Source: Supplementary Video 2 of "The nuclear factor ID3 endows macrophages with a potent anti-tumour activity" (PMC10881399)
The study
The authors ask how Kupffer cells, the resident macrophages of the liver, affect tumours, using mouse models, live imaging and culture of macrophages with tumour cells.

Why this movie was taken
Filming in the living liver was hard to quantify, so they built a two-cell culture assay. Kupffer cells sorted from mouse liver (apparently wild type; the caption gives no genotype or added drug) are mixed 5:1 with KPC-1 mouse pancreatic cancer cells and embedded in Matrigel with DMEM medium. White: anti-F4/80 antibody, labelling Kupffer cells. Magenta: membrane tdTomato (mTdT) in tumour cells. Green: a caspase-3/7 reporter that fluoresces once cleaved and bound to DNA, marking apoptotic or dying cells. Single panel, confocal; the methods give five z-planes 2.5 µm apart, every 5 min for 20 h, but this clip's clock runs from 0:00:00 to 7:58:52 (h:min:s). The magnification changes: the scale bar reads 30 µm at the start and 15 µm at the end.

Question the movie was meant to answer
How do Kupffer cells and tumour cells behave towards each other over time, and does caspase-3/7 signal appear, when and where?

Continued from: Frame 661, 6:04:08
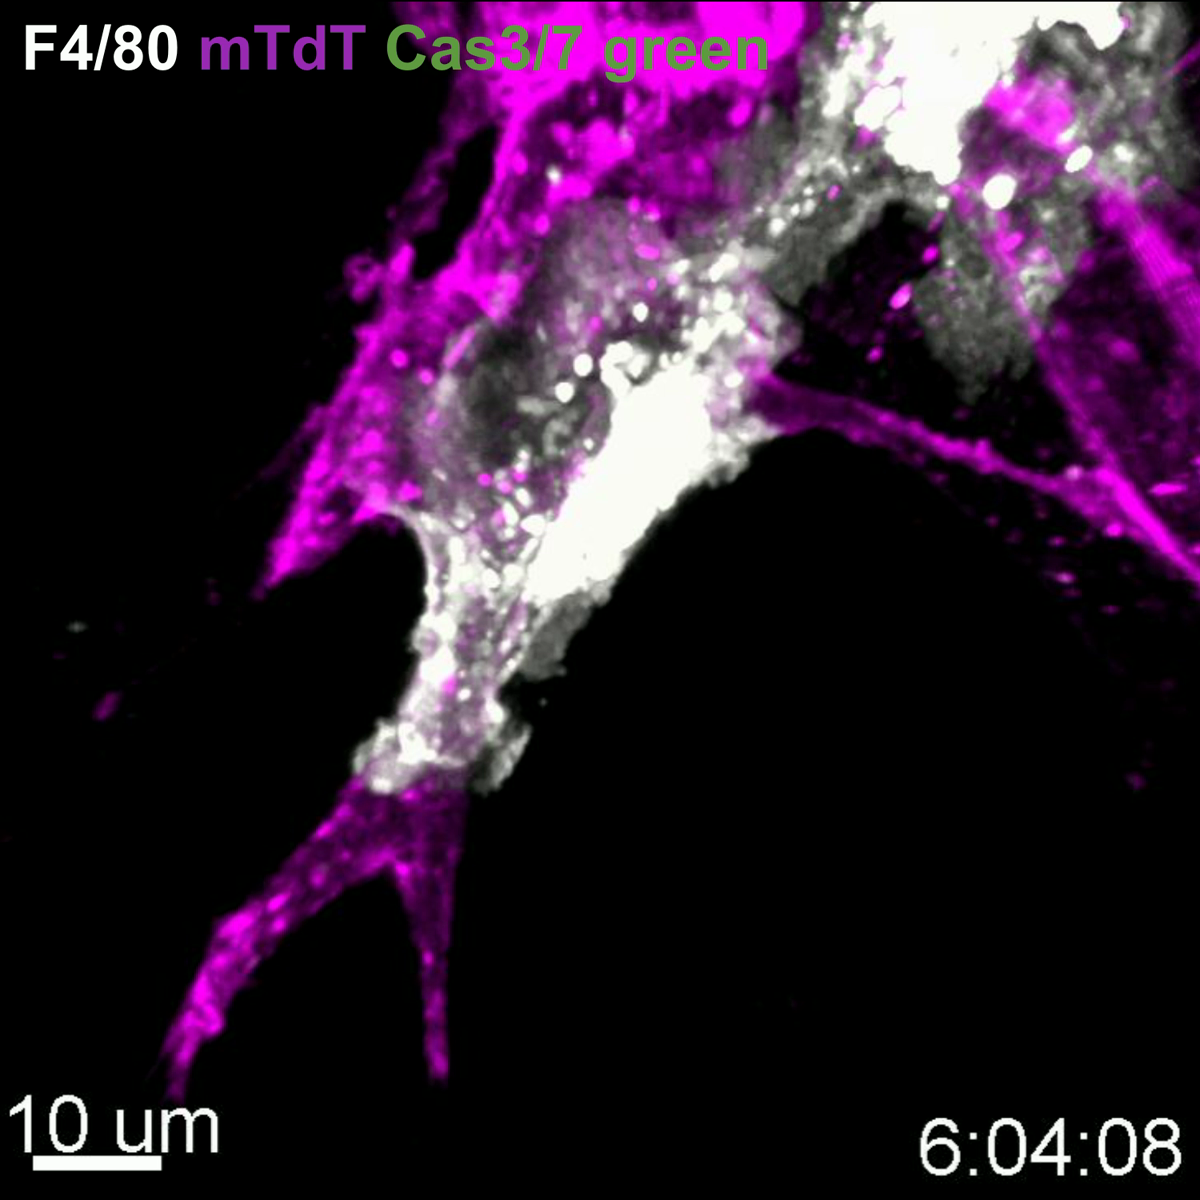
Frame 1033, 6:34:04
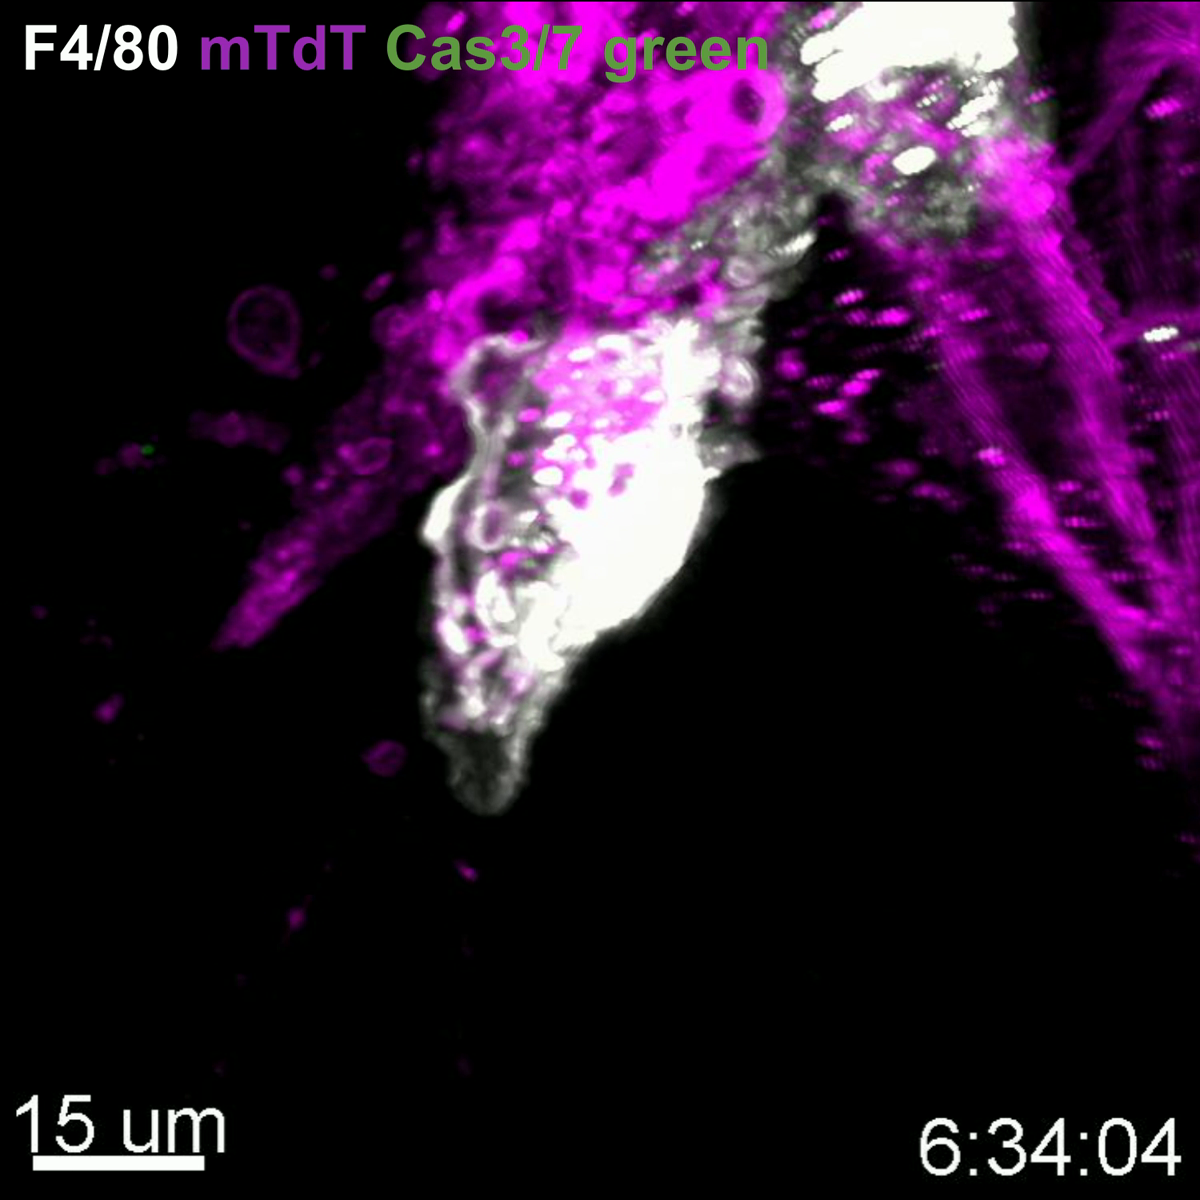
The tumour cell comes apart before the Kupffer cell draws most of it in. By 6:09:07 one fork branch has thinned to a beaded thread, as a retracting cell leaves behind, and membrane has clumped at its base. By 6:14:07 blebs 2–3 µm wide bud there, while F4/80 forms a bright rim around a dim oval about 13 by 21 µm, probably the tumour cell body under a cup-like sheet. By 6:19:06 the other branch has gone, leaving tdTomato specks along its course, and by 6:24:05 the cell's membrane has drawn up into a folded mass toward the strand. Only at 6:29:05–6:34:04 does a dense tdTomato mass lie within the F4/80-positive body, with membrane rings up to about 6 µm across, consistent with tumour material in phagosomes. The process toward the neighbouring cell lasts until 6:24:05 and then disappears.

The order is therefore hours of coverage, then retraction and blebbing, then apparent uptake. Blebbing suggests that the cell was already failing as it was drawn in. Macrophage attack is a plausible cause, but the neighbouring tumour process also blebs, so wider stress may contribute.

The reporter still shows no positive nucleus. A pinpoint travels with the tumour mass, like those present at 6:04:08, and a speck under 1 µm lies near outside debris. Apparent uptake thus occurs without evident nuclear caspase-3/7 activation.

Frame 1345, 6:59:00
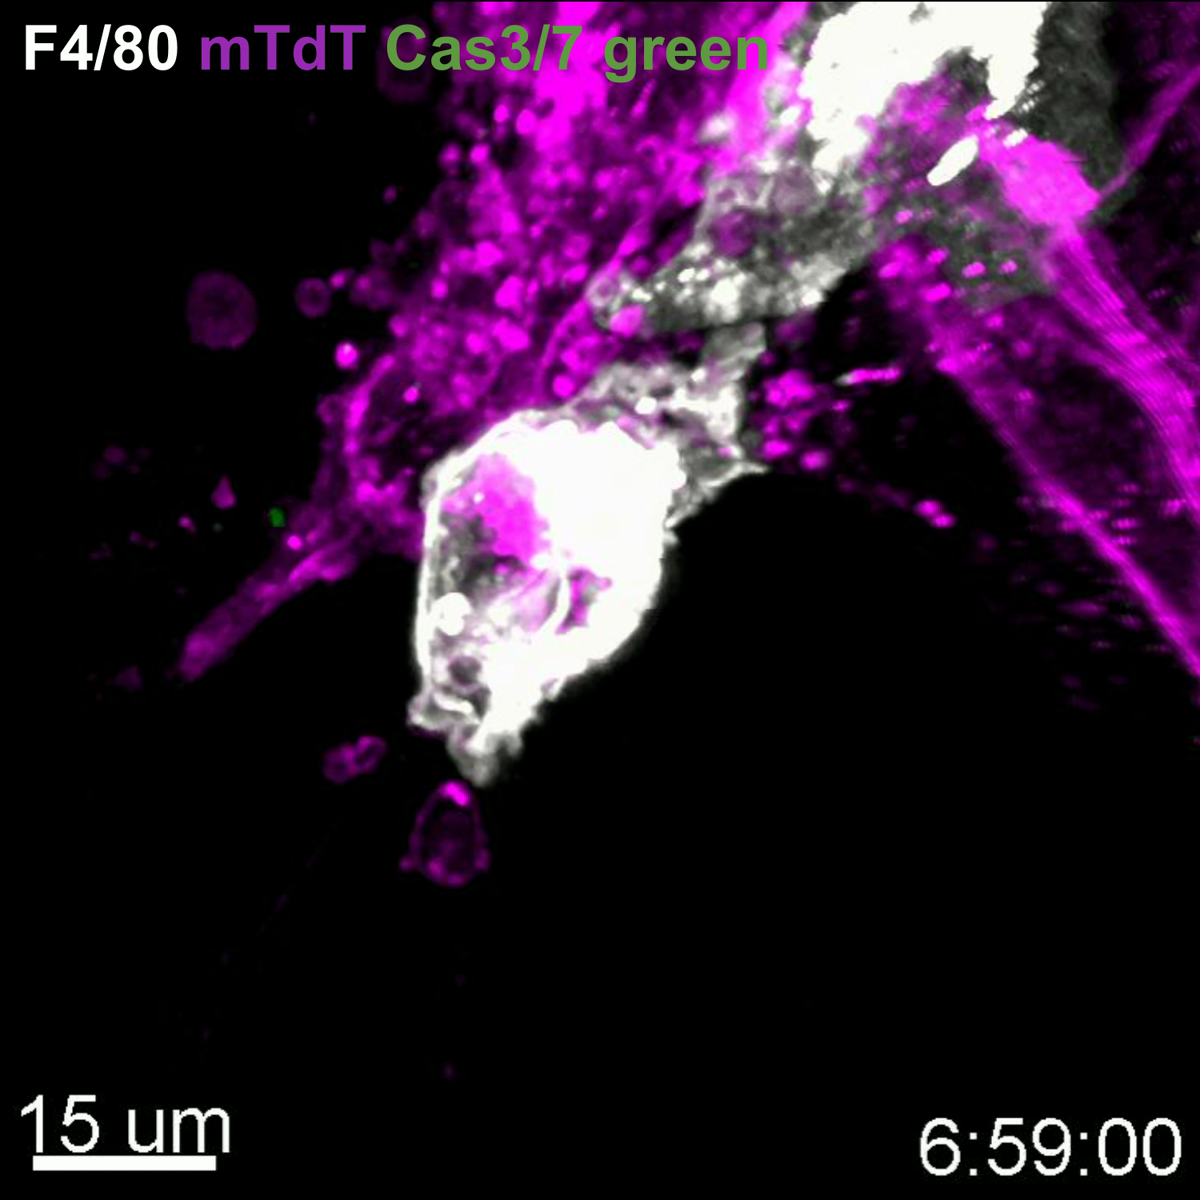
The Kupffer cell is consolidating what it has taken up. It has rounded from an elongated shape into a compact body about 20 µm wide, tapering at its base, with an almost continuous F4/80-positive border around the tumour material. The tdTomato inside is a lumpy mass roughly 15 µm across, partly masked by saturated F4/80, with dark vacuole-like gaps and separate beads toward the tip. This strengthens the case for engulfment over surface coverage, and the beads suggest phagosomes being subdivided, though breakdown is not shown.

Enclosure at the tip may be incomplete. A membrane ring about 6–8 µm long appears just beyond it at 6:39:03, and a thin tdTomato tether runs from the ring back to the enclosed mass until about 6:54:01; by 6:59:00 a gap separates them. The ring is probably a bleb of the captured tumour cell pushed out through the macrophage's tip, rather than unrelated debris. The neighbouring tumour process persists, but its parent cell looks increasingly beaded, so stress may extend beyond the target.

A caspase-3/7 speck of about 1.3 µm is visible outside the macrophage at 6:59:00. A pinpoint still sits in the engulfed mass, but like the one seen since before uptake it is far too small for a nucleus, so classical apoptosis before uptake still lacks support.

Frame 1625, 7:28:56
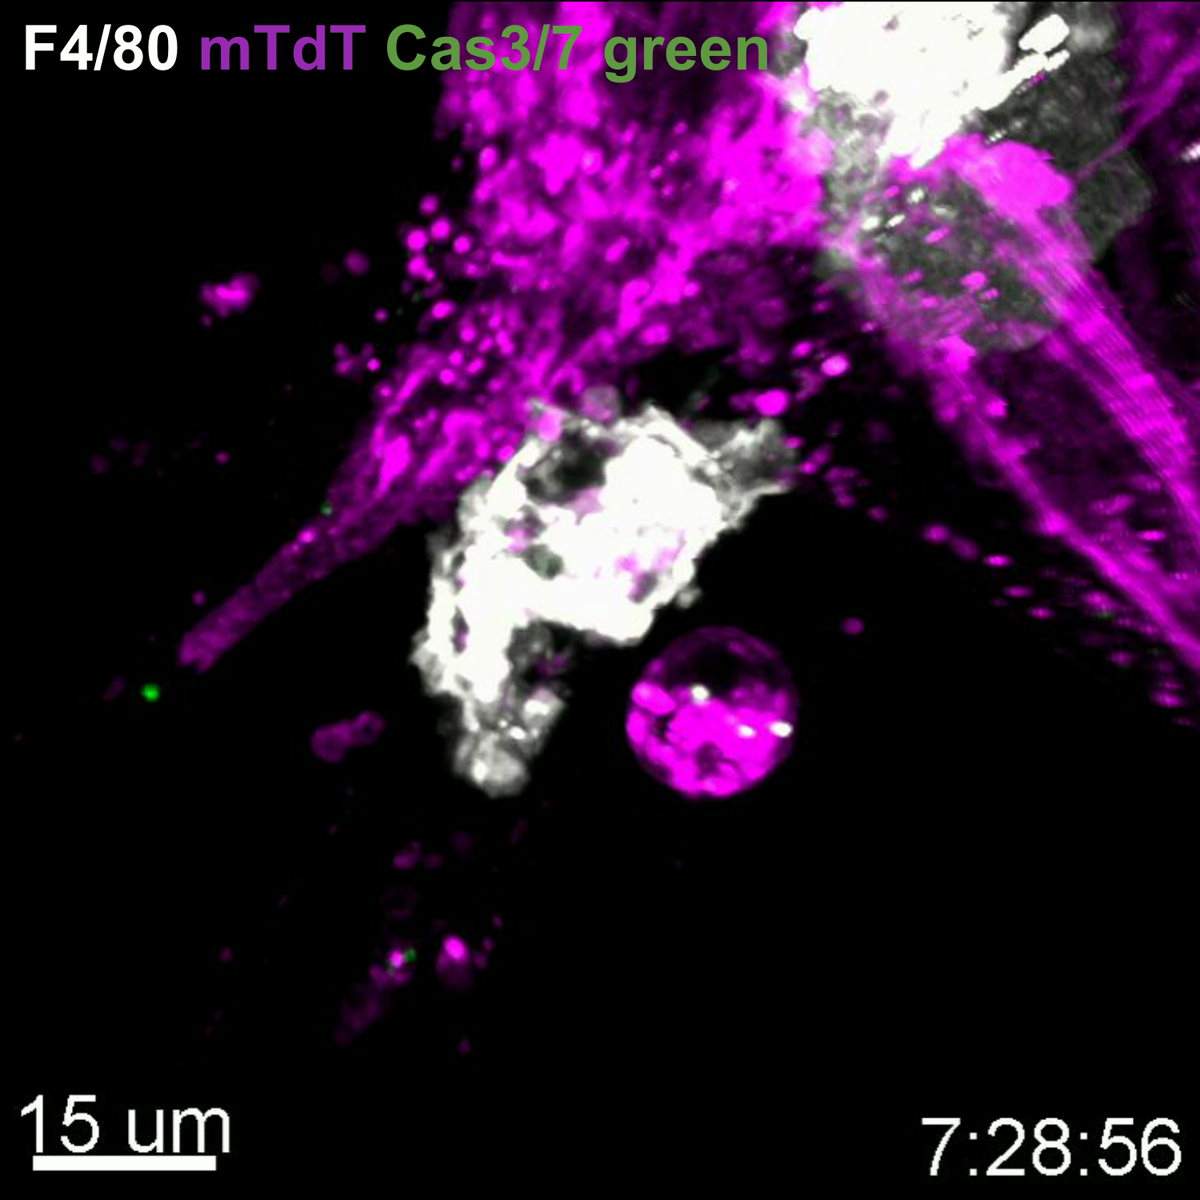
The Kupffer cell loses a large part of its cargo. At 7:04:00 a body packed with tdTomato membrane bulges from the tip where the ring sat, joined by a narrow neck, partly sleeved in F4/80, to the mass still inside. By 7:08:59 the neck has parted and the body is free, with an F4/80 cap on its pointed end. With its blebs it covers about 200 µm², against about 150 µm² for the cargo left behind. The tumour cell was thus only partly engulfed, or was split and partly expelled. Contraction by the Kupffer cell could have squeezed it out, or a swelling remnant may have escaped a cup that never closed. Macrophages can expel engulfed yeast without lysing (PMC3430864), but the mechanism here is unknown.

The freed body keeps F4/80 spots, probably torn-off macrophage membrane, and its clear bulge shifts sides. By 7:28:56 it is a sphere about 14 µm across with a clear dome, as a swelling, dying cell might form, yet without a caspase-positive nucleus.

The retained mass becomes clustered beads around dark vacuoles, consistent with phagosomes maturing. A faint, diffuse caspase-3/7 patch appears in it at 7:13:58, is largest at 7:18:58 and is weaker by 7:28:56, so caspase activity becomes detectable in material already taken up. The ring breaks up by 7:23:57 into debris with small positive specks.

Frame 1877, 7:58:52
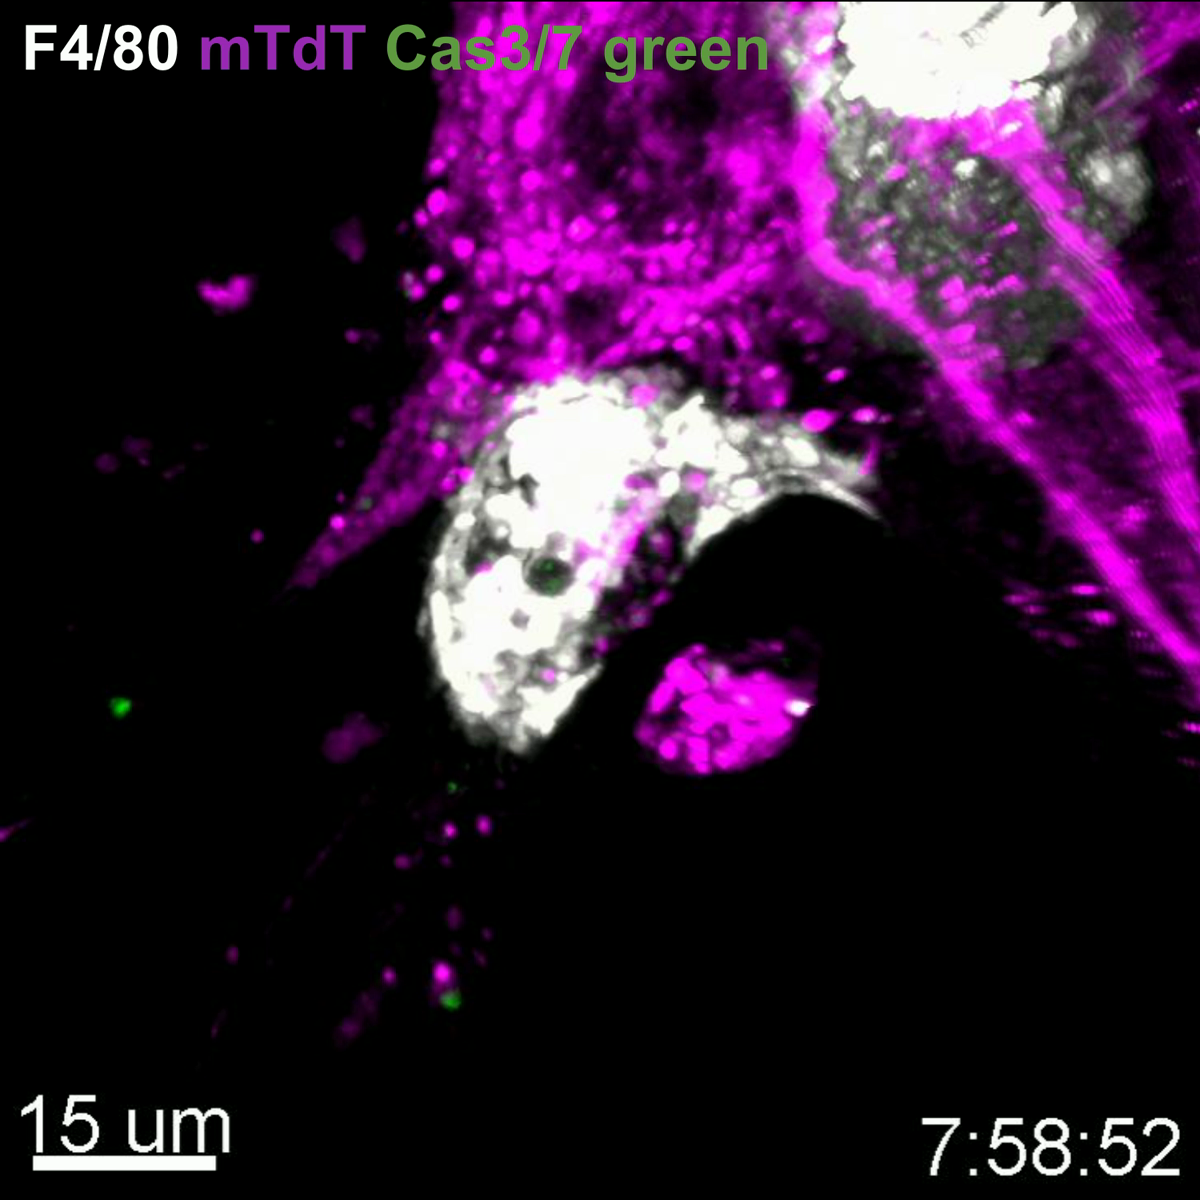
The body released by the Kupffer cell now dies with strong caspase-3/7 activity. At 7:28:56 its swollen dome was negative; by 7:33:56 the dome is a thin, deflated ghost and a curved, strongly positive patch about 10 by 5.6 µm lies against it. A patch of that size probably marks condensed or spilling nuclear DNA. Its area then falls steadily, from 33 to 24, 15, 7 and about 1 µm² by 7:53:53, and none is left at 7:58:52. The tdTomato clump beneath stays in view, so leakage of reporter-bound DNA from a ruptured cell fits better than a general loss of focus. The dome's collapse and the signal appear within one five-minute step, so their order is unresolved. Ballooning followed by lysis is typical of secondary necrosis, which caspase-3 can drive through a gasdermin (PMC5216131); whether that acts here is a guess.

The Kupffer cell remains active, spreading into a crescent and extending an arm about 8 µm toward the tumour strand. Its retained tdTomato cargo separates into bead clusters, supporting phagosomal processing, and a 3–4 µm vacuole keeps weak caspase-3/7 signal, perhaps ingested apoptotic material. The neighbouring tumour process shortens by about 11 µm, but its parent cell shows no positive nucleus.

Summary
Kupffer cells grip tumour cells with actin-driven sheets, and one here goes on to take up tumour material, then loses part of it. From 0:00:00 to 0:14:57 they ruffle and probe viable KPC-1 cells without visible harm. The small macrophage between two protrusions then climbs onto one of them, has spread over the tumour cell's outer end by 3:09:33, and by 6:04:08 forms a collar around a forked protrusion that is still intact and growing. The tumour cell therefore tolerates hours of contact. It then fails quickly: one fork branch thins to a thread by 6:09:07, blebs form by 6:14:07, the fork is gone by 6:19:06, and a dense tdTomato mass lies within the F4/80-positive body by 6:29:05–6:34:04. By 6:59:00 the Kupffer cell has rounded around this cargo. At 7:04:00 a large part of it bulges out of the macrophage's tip through a neck, and by 7:08:59 it is free. The freed body swells into a sphere by 7:28:56, then deflates and shows a strong caspase-3/7 patch at 7:33:56, which fades to nothing by 7:58:52. The retained cargo becomes beads and vacuoles with faint caspase-3/7 signal from 7:13:58, and the Kupffer cell ends active and spreading.

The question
The movie answers partly. It shows a Kupffer cell binding, covering and apparently engulfing much of a tumour cell. Before the collapse the reporter shows only pinpoints of about 1–2 µm (6:04:08), and no positive nucleus appears as the cell retracts, blebs and is drawn in. Caspase-3/7 signal comes later: diffuse in the engulfed cargo from 7:13:58, and strong, over about 33 µm², in the released body at 7:33:56, roughly 85 minutes after retraction began. This favours attack on a cell that looked viable over clearance of an apoptotic one. It does not prove killing by the macrophage: blebbing precedes uptake, a neighbouring tumour process blebs too, the reporter could miss early or caspase-independent death, five widely spaced planes limit proof of internalisation, and there is no tumour-only control here.

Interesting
The target tolerates hours of coverage, then starts to collapse within one five-minute step and is largely drawn in within 30 minutes. This may mean a threshold, such as accumulated membrane damage or loss of a "don't eat me" signal like CD47. I am fairly sure of the timing, not of the cause. Faster imaging with a calcium or membrane-integrity dye, with and without CD47 or phagocytosis blockade, would test it.

Engulfment is not final: about half of the tumour material, by area, leaves through the macrophage's tip. It may be squeezed out, or may escape a cup that never closed. The release is clear, the mechanism is not. Faster, deeper imaging with a probe for sealed, acidified phagosomes would separate these.

The released body swells before its nucleus-sized caspase-3/7 signal is detected, then loses that signal over about 25 minutes. Secondary necrosis with leakage of DNA would fit; its tdTomato clump stays in view, so focus drift alone is less likely. Confidence is moderate. Propidium iodide and caspase, RIPK3 or gasdermin inhibitors would help.

Vulnerability looks uneven. A tumour process beside the large Kupffer mass keeps a continuous border, while the target's neighbour blebs and becomes beaded without a positive nucleus. Macrophage or tumour heterogeneity, bystander stress or phototoxicity are possible. Confidence is low, from one field. Tracking many pairs, with tumour-only and low-light controls, would help.

